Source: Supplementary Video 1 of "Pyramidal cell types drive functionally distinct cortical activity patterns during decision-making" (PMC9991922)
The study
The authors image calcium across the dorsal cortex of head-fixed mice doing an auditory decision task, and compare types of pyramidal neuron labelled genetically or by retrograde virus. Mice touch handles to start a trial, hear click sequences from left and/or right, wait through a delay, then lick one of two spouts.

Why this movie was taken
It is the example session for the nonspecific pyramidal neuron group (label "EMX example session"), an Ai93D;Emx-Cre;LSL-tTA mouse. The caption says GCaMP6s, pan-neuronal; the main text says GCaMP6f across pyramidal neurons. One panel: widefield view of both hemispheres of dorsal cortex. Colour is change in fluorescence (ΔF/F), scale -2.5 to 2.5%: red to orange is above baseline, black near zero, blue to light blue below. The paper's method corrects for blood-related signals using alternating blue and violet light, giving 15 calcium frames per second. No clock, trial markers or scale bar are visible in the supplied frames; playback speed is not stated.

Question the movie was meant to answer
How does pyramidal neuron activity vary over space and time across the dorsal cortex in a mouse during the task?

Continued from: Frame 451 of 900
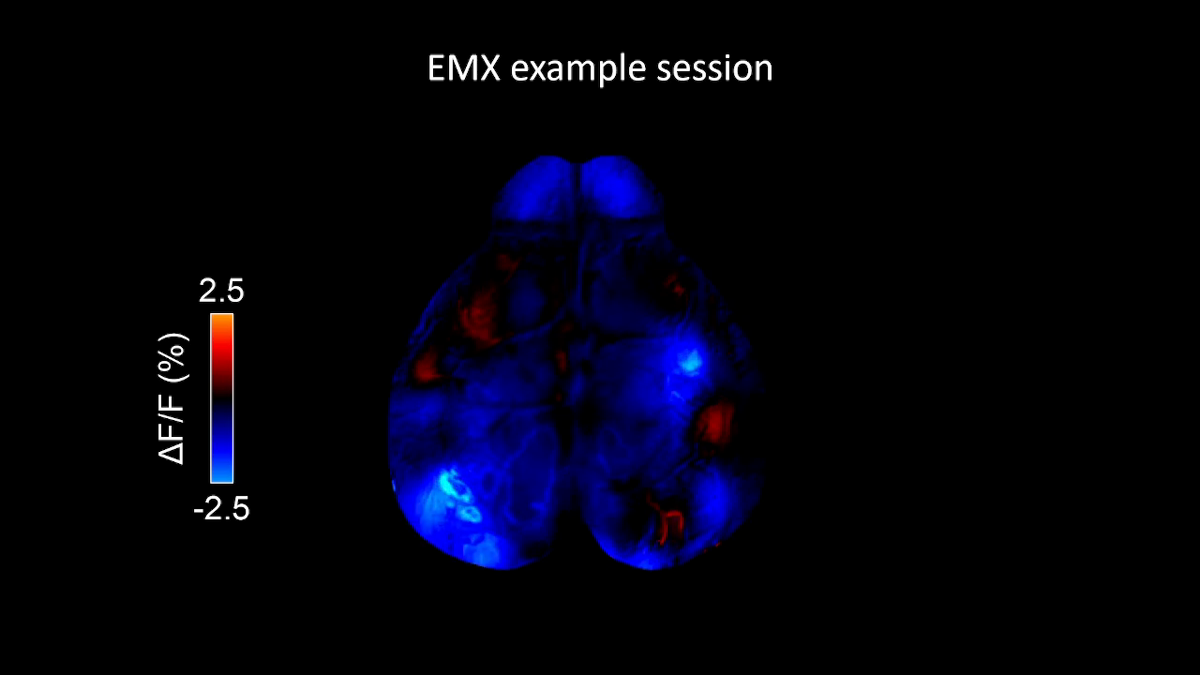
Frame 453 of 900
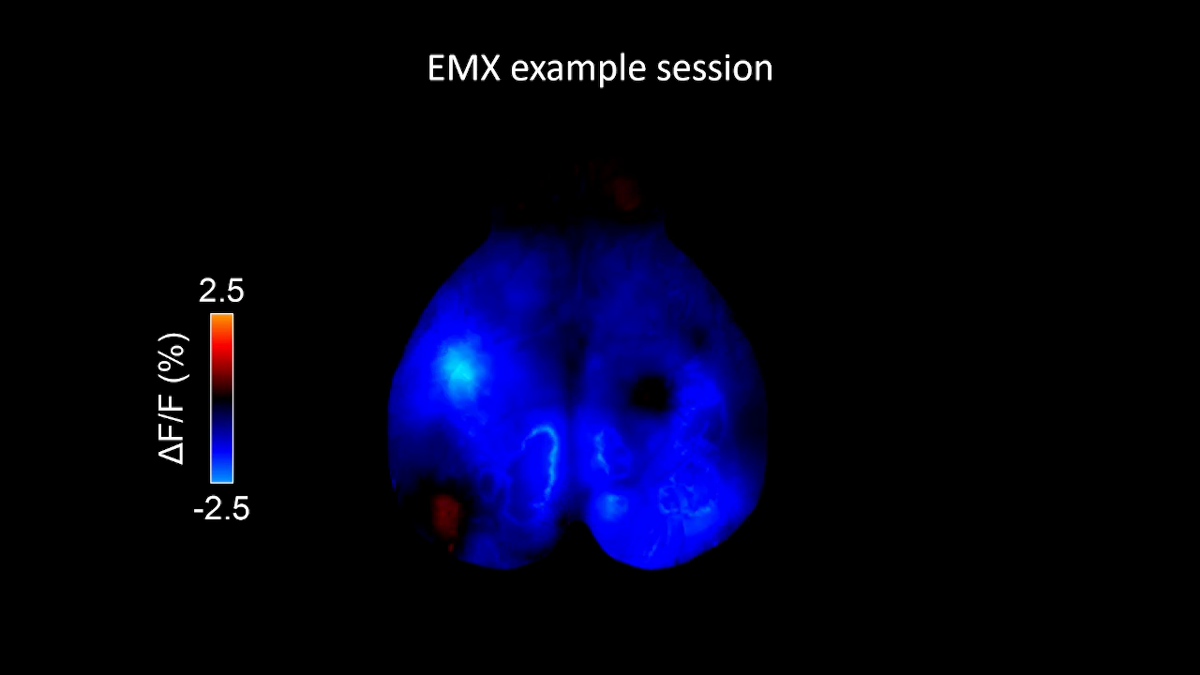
The pyramidal network's pattern is replaced within two frames, so this is probably a third join between trials rather than a neuronal transition. Opposite changes occur together: visual cortex in one hemisphere jumps from beyond the scale's lower end to a small patch above baseline, while that hemisphere's active frontolateral strip vanishes and probable forelimb somatosensory cortex behind it becomes the deepest trough. In the other hemisphere, the lateral, possibly auditory, patch and somatosensory trough disappear together, leaving a limb or trunk spot near baseline. Spiking can raise GCaMP quickly, but calcium unbinding would probably be too slow for such simultaneous losses. The bulbs rise to near baseline as most cortex falls, ruling out a uniform offset.

The new segment therefore probably starts in its own low state, with lopsided visual and limb activity, and should not be read as the end of the staggered decline. The vessel-like bracket turns negative and curved outlines sharpen beside retrosplenial cortex, so residual blood or motion effects probably contribute.

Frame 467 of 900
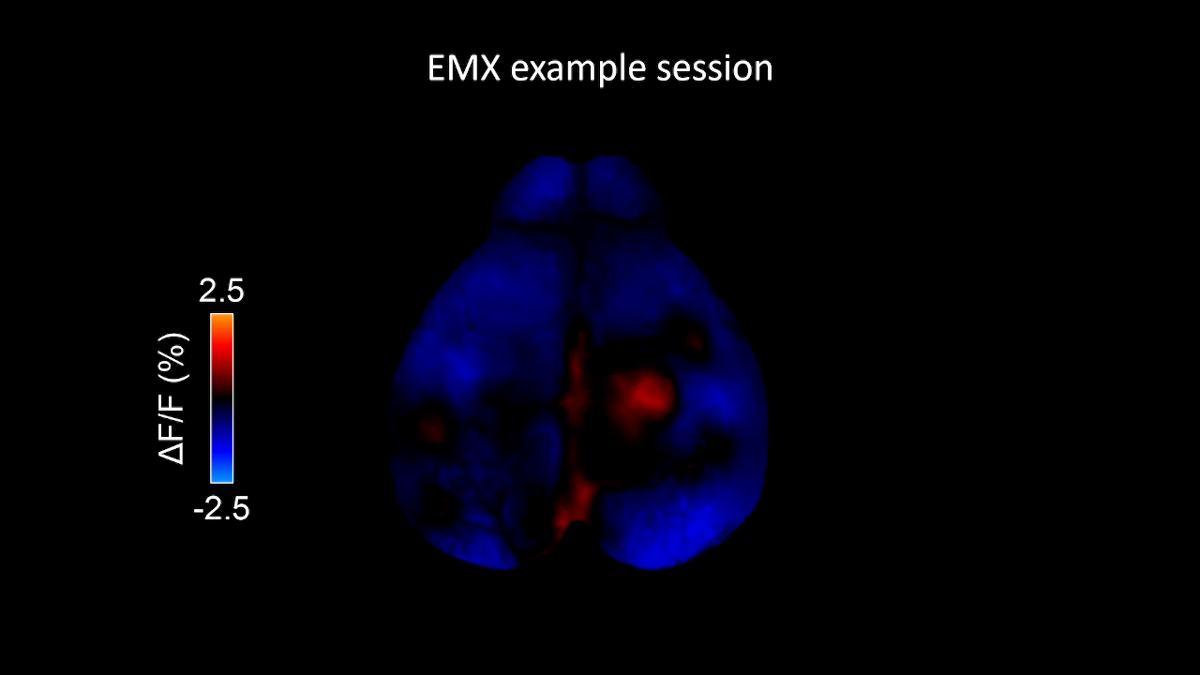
The pyramidal network deepens its low state, then climbs out of it through a one-sided limb focus before the midline joins. First the small visual patch falls to baseline, the forelimb trough in the same hemisphere passes the scale's lower end, and opposite visual cortex sinks further. Most cortex then recovers, but the limb or trunk spot that had stayed near baseline crosses it first and spreads back and inward. A midline strip follows, with small lateral somatosensory spots on both sides, while visual cortex lags, deepest on the limb-focus side.

Input from the opposite limb or trunk could drive the focus, with arousal or thalamic drive lifting the rest; both are guesses. The midline strip may be retrosplenial and medial frontal activity, but also overlies large veins. Vessel-like outlines sharpen and fade with the low, so its depth is partly uncertain. The bulbs sink while cortex recovers, against a uniform offset.

The visual patch also fades within a few frames, but by only about half a percent and in one place. What marks the preceding replacement as a probable join is therefore not speed alone but large, opposite changes across much of the cortex at once.

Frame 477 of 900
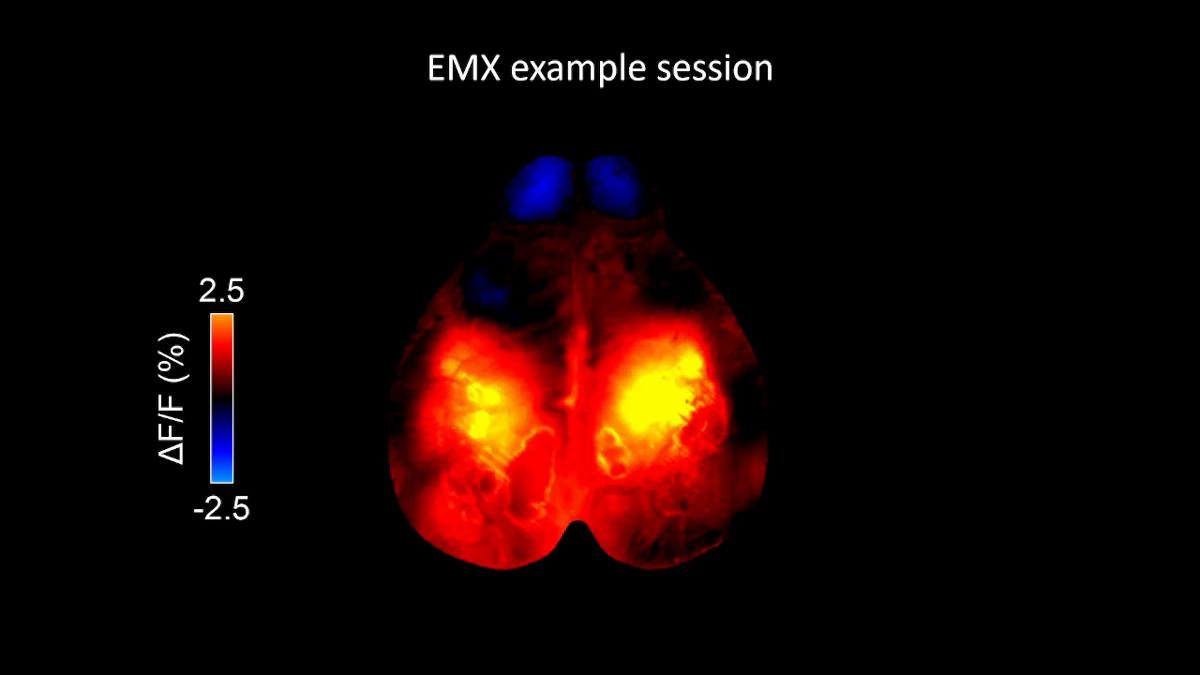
The pyramidal network builds its one-sided limb focus into a strong bilateral somatosensory wave that then spreads to most of the cortex. The leading focus merges with the small lateral spot ahead of it, probably forelimb territory, while the opposite limb cortex rises from baseline slightly later. Both climb steadily past the scale, the leader over a larger area and its counterpart as two peaks, probably forelimb and hindlimb. Visual cortex follows unevenly, rising last on the leading side. Frontal motor areas mostly cross baseline only in the final step, when the midline also jumps.

Touch and proprioceptive input through thalamus, from gripping or a whole-body adjustment, could drive the limb wave, with callosal input or arousal recruiting the rest; these are guesses. The midline strip stalls and partly fades while limb cortex climbs, so it is not simply spillover from the limb areas.

The bulbs stay low, arguing against a uniform offset, but sharpening loops near retrosplenial cortex suggest motion or residual blood signal adds locally.

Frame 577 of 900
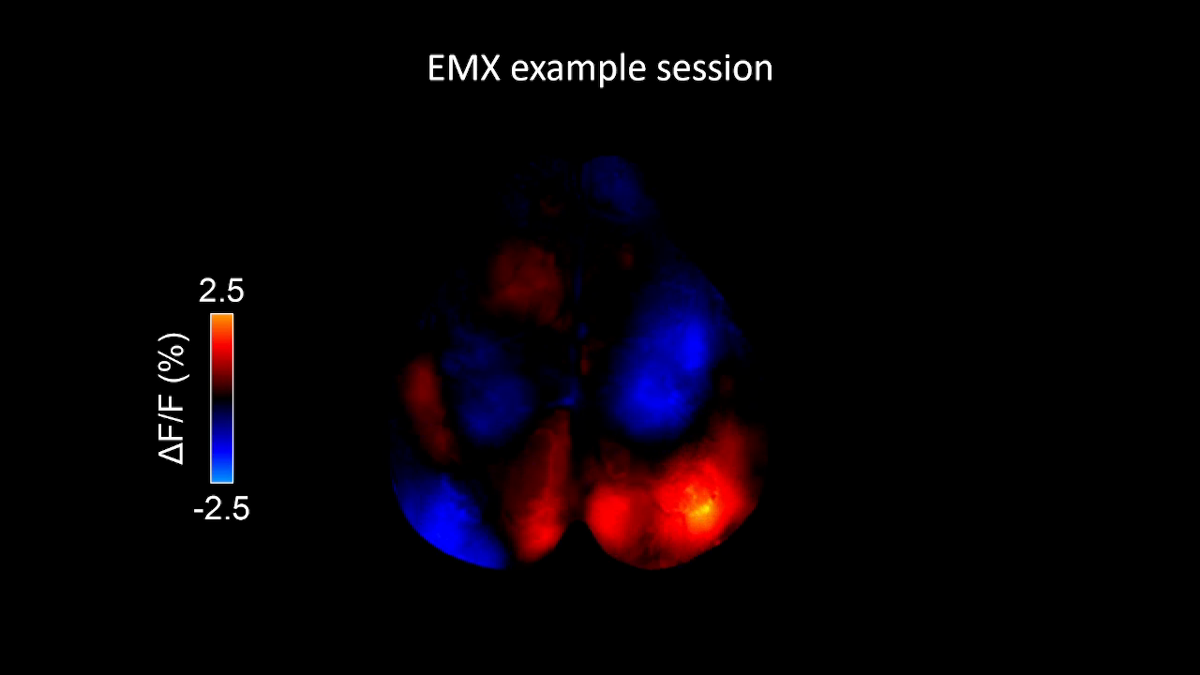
The pyramidal network carries the limb wave to a cortex-wide peak, collapses into a broad low, and re-emerges through visual cortex. At the peak, the lagging limb cortex overtakes the leader and retrosplenial cortex exceeds the scale. Lateral visual cortex then falls first, and the late limb area fades before the leader, whose small remnant persists as retrosplenial and visual cortex sink. The low is deepest first in posteromedial cortex of one hemisphere and then in far-lateral somatosensory cortex on both sides.

Recovery begins in paired posteromedial and lateral foci, possibly higher visual areas. In the former leading hemisphere, visual activity now grows strong beside the deeper limb trough; in the other, the lateral focus has reversed below baseline while a frontal motor patch and a far-lateral strip rise. Unequal visual or attention-related input could separate the hemispheres. The changes are graded throughout, with no sudden replacement, so the rise, fall and recovery can be read as one continuous sequence.

The bulbs peak after cortex and outlast it, which would fit sniffing or delayed blood signal. The persistent retrosplenial outline turns negative during the low, which leaves its depth uncertain.

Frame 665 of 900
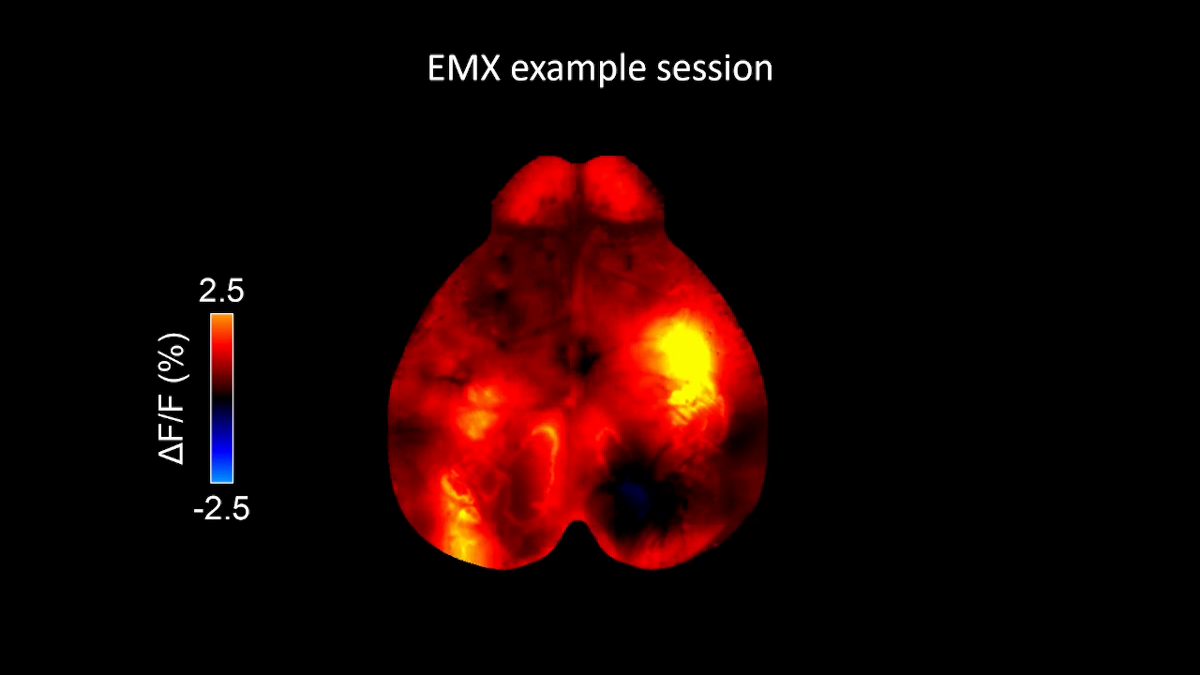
The pyramidal network returns to its frontal–lateral–visual state, narrows to a midline and visual state, and then, after a probable fourth join between trials, builds an uneven limb-dominated wave. Frontal motor and far-lateral areas first rise on both sides while limb cortex recovers to near baseline, again suggesting a preferred configuration. Limb cortex then sinks as retrosplenial and medial frontal activity persists, and visual dominance switches hemispheres, the newly leading area passing the scale. Between frames 617 and 619 this area loses most of its signal, midline activity nearly vanishes and posteromedial cortex falls below baseline, probably too fast for GCaMP clearance.

The new segment opens low, with the deepest trough in one probable forelimb area. Caudal visual cortex strengthens in the opposite hemisphere, and the low forelimb area then surges past the scale and holds, while its counterpart lags as two smaller peaks. Medial visual cortex on the stronger limb side now dips just below baseline.

Unequal paw input through thalamus, on top of arousal or movement drive, could explain the wave. The deepest trough and later peak share position and ragged edge, so large forelimb swings may partly reflect fixed local signal gain, from GCaMP level or vessels. The bulbs again brighten after the limb rise, fitting sniffing or delayed blood signal.

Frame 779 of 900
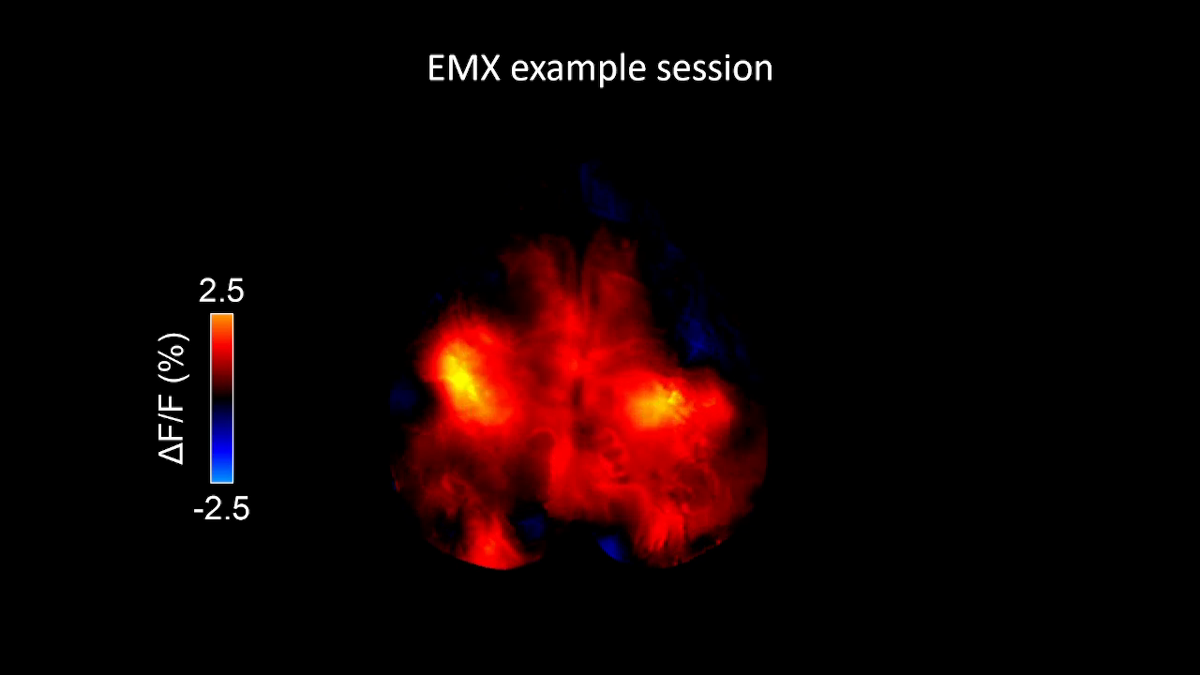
The pyramidal network collapses from its limb-dominated wave into a deep low, then generates another with the limb lead changing sides. The dominant forelimb patch outlasts the rest of cortex before fading. Retrosplenial cortex and the visual area that had just peaked then fall beyond the scale's lower end. As the low eases, paired far-lateral foci activate, followed by frontal motor and posteromedial visual areas, both stronger on one side, while limb cortex stays low; this again resembles the frontal–lateral–visual state. A cortex-wide rise follows, strongest in the same forelimb area as before. Now that patch has contracted back and inward, its counterpart has expanded past it, frontal activity has waned, and a posteromedial visual pair has dipped.

This echoes the earlier lead switch and posteromedial dip, suggesting a recurring sequence. Staggered paw contact and postural adjustment could drive it; the far-lateral foci could be auditory or orofacial. No sudden replacement interrupts the interval, so the phases can be read as continuous. Sharp vessel-like outlines at the rise suggest residual blood or motion signal. The bulbs stay low during the rise, arguing against a uniform offset.

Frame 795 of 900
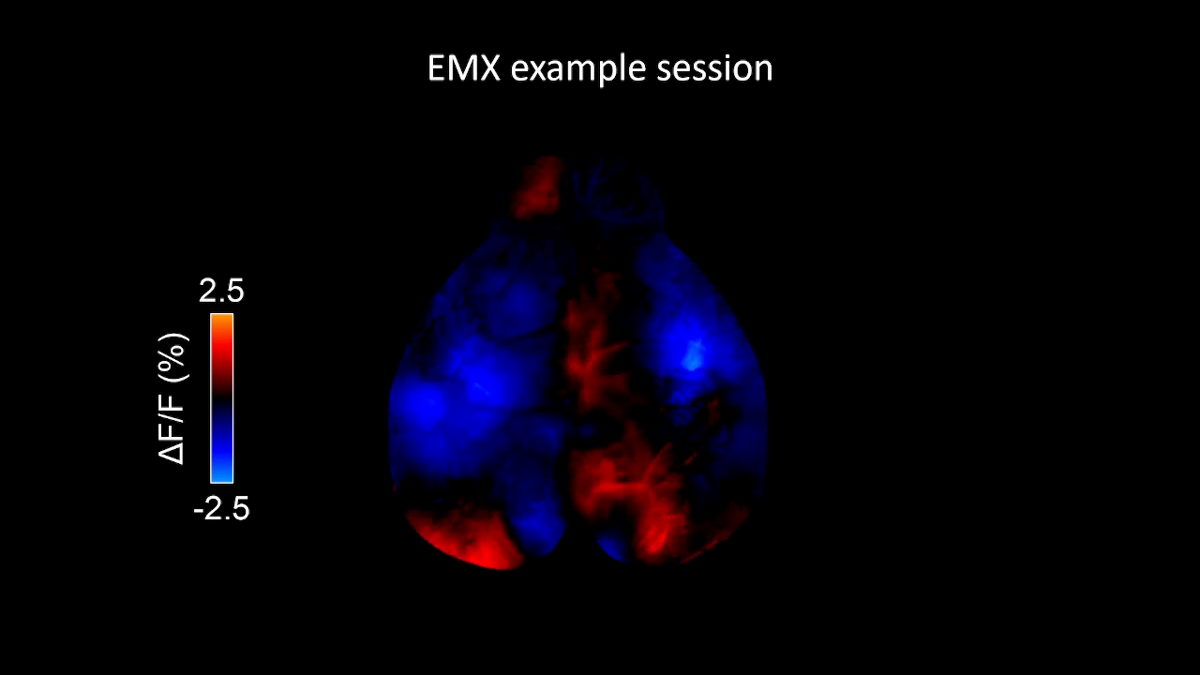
The pyramidal network loses its limb-dominated wave unevenly, leaving one hemisphere largely low and the other active medially. The contracted limb patch dims first, but only to near baseline, while the probable forelimb cortex ahead of it sinks toward the scale's lower end. Opposite it, the larger patch falls from its medial, probably hindlimb, side outward; its lateral forelimb rim survives briefly, then most somatosensory and frontal cortex there drops below baseline. Caudal visual cortex stays active on both sides, so this is not a global shutdown.

Forelimb areas thus decline at different times, which would fit staggered paw release, or loss of thalamic drive with local inhibition; both are guesses. The decline proceeds in small, graded steps throughout, arguing against a trial join within it.

The remaining midline and retrosplenial activity sharpens into vessel-like branches, so part may be residual blood signal. Only one bulb brightens, the first clear split between them here, which weakens a shared sniffing or arousal explanation for this rise.

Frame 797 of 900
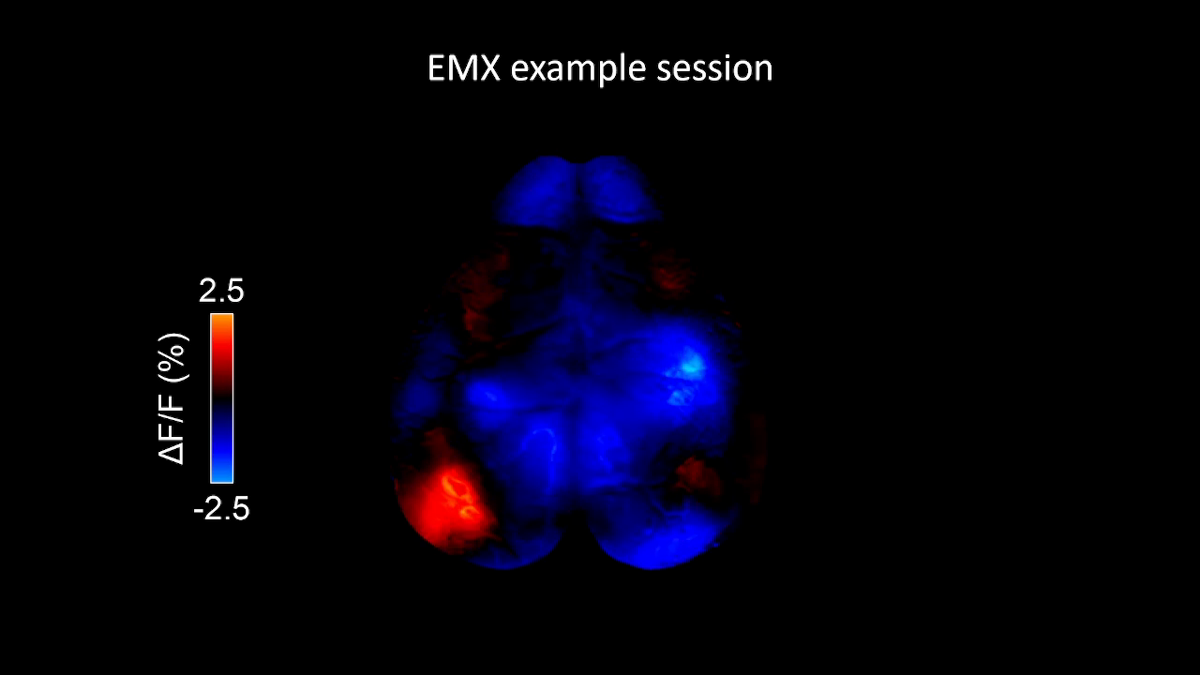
The pyramidal network's state is replaced within two frames and then holds, so this is probably a fifth join between trials. In the hemisphere that was active medially, retrosplenial, medial frontal and caudal visual cortex jump from above baseline to below it, which is probably too fast for GCaMP clearance. In the other, lateral visual cortex becomes strongly active while its caudal edge sinks and the far-lateral somatosensory trough largely disappears. Weak frontolateral activity appears on both sides. The bulbs change from split to evenly low.

The new segment probably opens with one-sided visual drive within a broad midline and limb low; unequal visual input is one possible cause. Loops inside the visual focus and the negative retrosplenial outline suggest some vessel or motion signal. Probable forelimb troughs lie in nearly the same places on both sides of the join, so these sites probably have high local signal gain.

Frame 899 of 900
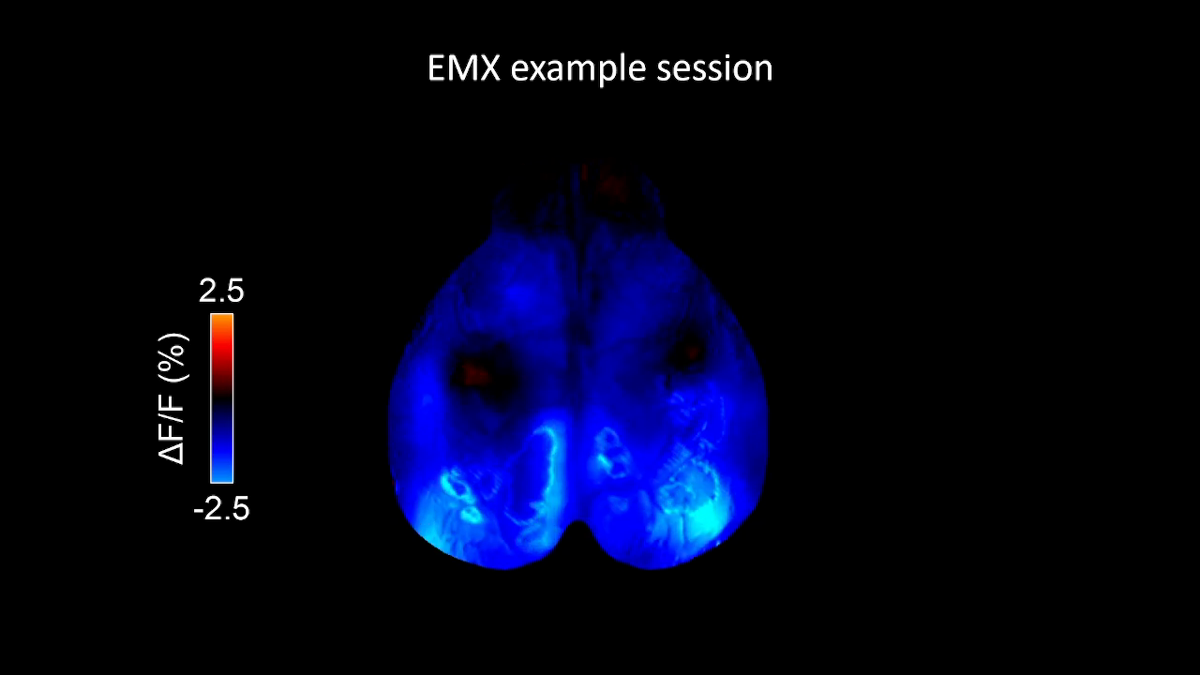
The pyramidal network swings from visual–retrosplenial to limb dominance, then falls into a cortex-wide low. One-sided visual activity becomes bilateral and recruits retrosplenial cortex while both limb troughs deepen. As these recover, lateral visual cortex wanes in the initially active hemisphere, whose limb area then exceeds the scale amid a broad rise. Limb activity next eases while the midline stays strong, then surges again on both sides as visual cortex sinks below baseline and the midline fades, following it once the surge has peaked. Limb drive is therefore separable from the global rise; paw or body input through thalamus could provide it.

Finally only small forelimb spots remain just above baseline, with visual cortex lowest. Lost arousal drive could cause this; the fall is graded, so it is unlikely to be a trial join, but sharp retrosplenial and visual outlines leave its depth uncertain. The bulbs peak with the second limb surge, fitting movement-linked sniffing or blood signal. Fixed gain alone cannot explain the limb asymmetry, because the deeper forelimb trough and the higher peak lie in opposite hemispheres.

